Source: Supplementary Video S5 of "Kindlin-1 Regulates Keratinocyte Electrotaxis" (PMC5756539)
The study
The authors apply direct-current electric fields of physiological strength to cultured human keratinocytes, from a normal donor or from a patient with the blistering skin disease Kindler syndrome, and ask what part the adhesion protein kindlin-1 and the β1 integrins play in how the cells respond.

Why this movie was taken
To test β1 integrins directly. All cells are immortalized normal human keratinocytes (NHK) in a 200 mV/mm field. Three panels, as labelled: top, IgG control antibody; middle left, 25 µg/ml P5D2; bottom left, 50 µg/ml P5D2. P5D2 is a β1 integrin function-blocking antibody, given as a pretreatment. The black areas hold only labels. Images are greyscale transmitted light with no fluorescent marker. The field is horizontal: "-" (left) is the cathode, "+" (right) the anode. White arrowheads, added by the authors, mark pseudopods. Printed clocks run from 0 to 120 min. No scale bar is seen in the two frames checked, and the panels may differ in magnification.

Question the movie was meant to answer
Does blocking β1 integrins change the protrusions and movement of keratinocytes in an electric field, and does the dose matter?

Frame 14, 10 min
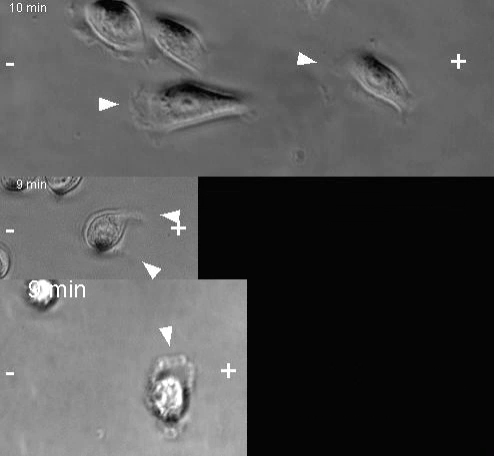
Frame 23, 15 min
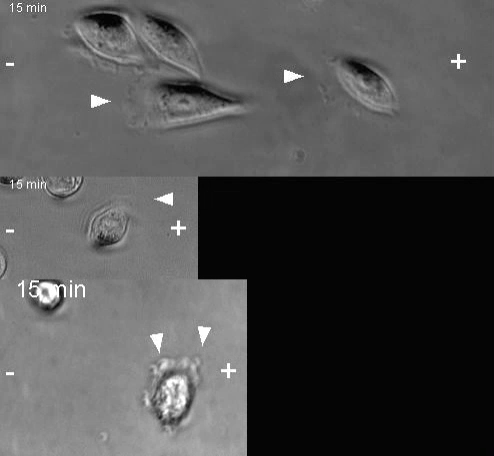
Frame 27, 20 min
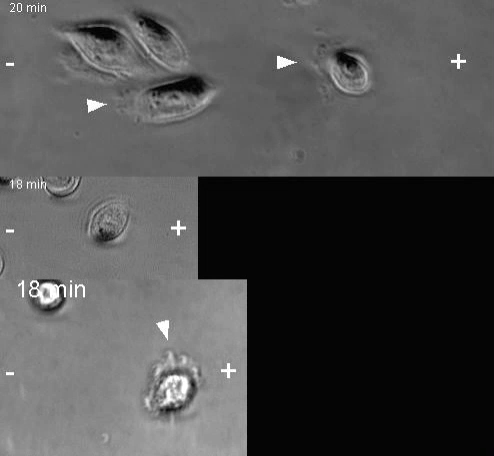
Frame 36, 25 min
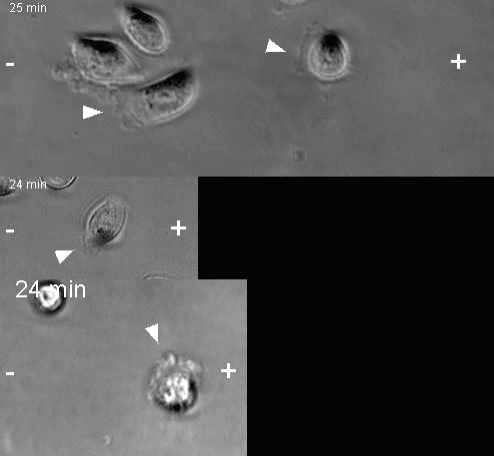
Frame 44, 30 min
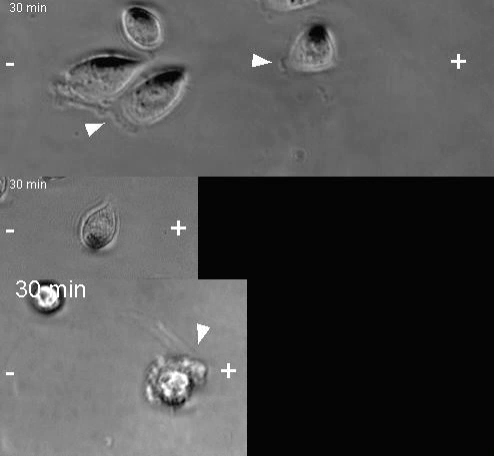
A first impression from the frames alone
Events in the two β1-blocked cells recur about every 24-27 min, at similar clock times. Seen: the 25 µg/ml cell draws out its anode-side process or corner at about 9, 33-36, 60-63 and 84 min, and withdraws it between. The 50 µg/ml cell makes its clearest cathodal steps at 36-42, 60-66 and 84-90 min. Inference: weak adhesion may turn continuous crawling into a slow relaxation cycle of stretching, tension build-up, rear release and pause. Agreement between panels could instead point to a shared disturbance, such as handling or a change in the field. The pattern is post hoc, with three or four events per cell and 3 min sampling, so chance is a serious alternative. The compact control shows no obvious matching rhythm.

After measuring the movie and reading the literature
A 25-minute rhythm in blocked skin cells: unproven
Two skin cells with a blocked adhesion protein repeatedly stretch and pull in, but the apparent 25-minute beat rests on three or four events per cell, depends on how shape is measured, and is not convincingly shared between the cells.

What is missing comes first: a rhythm needs many blocked and control cells over hours. Here there is one measurable cell per dose, two in all, and control rear length could not be measured because cells touch.

Keratinocytes in a steady field normally glide toward the cathode. The first reader proposed that blocking β1 integrin breaks this into a stretch-and-release cycle of about 25 min, at similar clock times in both cells.

The events exist. The 25 µg/ml cell's anodal reach peaks at 9, 36 and 60 min, with a weak fourth peak at 87 min that is a corner, not a process. The 50 µg/ml cell jumps cathodally three times, at 36-42, 60-66 and 84-93 min. In that one cell of two, a long rear precedes advance (r = 0.68, p 0.03, one of six pairs tried); in the other the sign is opposite (-0.44).

The rhythm is weaker. For it: in the 25 µg/ml cell, horizontal reach recurs at 24-27 min under four outline thresholds, one borderline, and velocity at 21-24 min under two of four. Against it: radial reach holds at one threshold only, aspect ratio at none, and radial-reach peak times move with threshold. In the 50 µg/ml cell no measure stands clearly above correlated noise across lags of 15-39 min, and there was no cathodal step in the first 30 min or after 93 min. All p values are post hoc. About a third of injected rhythms of 1 SD were missed, so a weak one is not excluded.

Shared timing is not supported. Velocities are anticorrelated (-0.35), and circular shifts often match event coincidence (p 0.11-0.13), though random event sets give 0.065. The reference cell in the 50 µg/ml panel moved about 3 px during one of three steps, far less than the marked cell's 20 px, so stage drift does not explain the steps.

Stretching is not confined to blocked cells: an IgG cell grows and withdraws a tail twice. Video S1 tracks show no mean velocity recurrence at 25 min in 8 NHK and 12 KS cells. The 60 min movies are too short, though one delta-PH cell stretched at 10, 35 and toward 60 min.

The paper reports lost pseudopod persistence and directedness without any period; Figure 5d and Supplementary Figure S1, both opened, plot none. In fish keratocytes low adhesion gives variable edge motion, and oscillation comes at high adhesion; irregular abrupt tail release is described for fibroblasts. Irregular stretch and release is the best reading. Its cause is untested, and a weak-adhesion clock remains a long shot.

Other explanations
1. Slow relaxation cycle caused by weak adhesion (about 15%). For: horizontal reach and partly velocity in the 25 cell; release-linked steps in the 50 cell. Against: in the 25 cell rear length does not precede advance (r = -0.44); its core moves toward the anode as the process extends, then returns, so the two cells do not show one common cycle. An IgG cell also stretches and releases. No myosin or adhesion test exists here.
2. Shared disturbance such as handling or a field change (about 3%). Against: velocities are anticorrelated, and in the 50 panel background and sharpness change smoothly at the steps. For, weakly: the round reference cell there also moved about 3 px cathodally over 60-66 min, while the marked cell's core moved about 20 px; it did not do so at 36-42 or 84-93 min. Separate dishes are assumed from the dose labels; there are no field logs.
3. Measurement or annotation artefact (about 4%). The authors' arrowheads sit on these processes and may have guided the first reader. My outlines mask them, which could shorten the reach in arrowed frames. Threshold choice moves the peaks.

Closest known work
Nearest, passages opened: PMC3086868, fish keratocytes on graded adhesion. Same: adhesion strength changes edge dynamics, tested by autocorrelation. Different: regular oscillations appear at HIGH adhesion with 100-400 s periods; low adhesion gives small round cells with variable protrusion and retraction. It also cites oscillatory trailing-edge retraction in keratocytes. This fits irregularity better than a weak-adhesion clock, though species and time scale differ.
PMC10881163, passages opened: keratinocytes glide with a stable trailing edge; fibroblasts retract a narrow tail irregularly and abruptly. Same: abrupt tail release is a known mode. Different: no P5D2, no electric field in the passages read.
PMC7380942 (listing only): RhoGTPase oscillations at the front and occasional waves to the rear; a possible mechanism, untested here.
PMC8942472 (listing only): cortical waves in Dictyostelium electrotaxis.
No 25 min rhythm in P5D2-treated or electrotaxing keratinocytes appeared in five searches of titles and abstracts. What would be left as new is only that rhythm, and it is not established.

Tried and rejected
First outlines leaked into arrowheads and labels, so these were masked. The 120 min outline of the 25 µg/ml cell leaked into a neighbour and was replaced or dropped. A check's very strong result for the 25 µg/ml cell (p < 0.001) is not the headline because radial reach and aspect ratio did not repeat it. A check returned nothing and was rerun faster as a check. At threshold 6 the 50 µg/ml radial reach jumps at 27-36 min, probably from leaking outlines. IgG outlines merged before 35 min and were coarse on the right-hand cell, so a rear-length rhythm in controls was not tested, only seen by eye. In S1 three NHK tracks were dropped for colour jumps. The S6 delta-PH cell had aspect-ratio peaks at 10 and 35 min and a rise to 60 min: suggestive of 25 min spacing, but one cell at 5 min sampling.

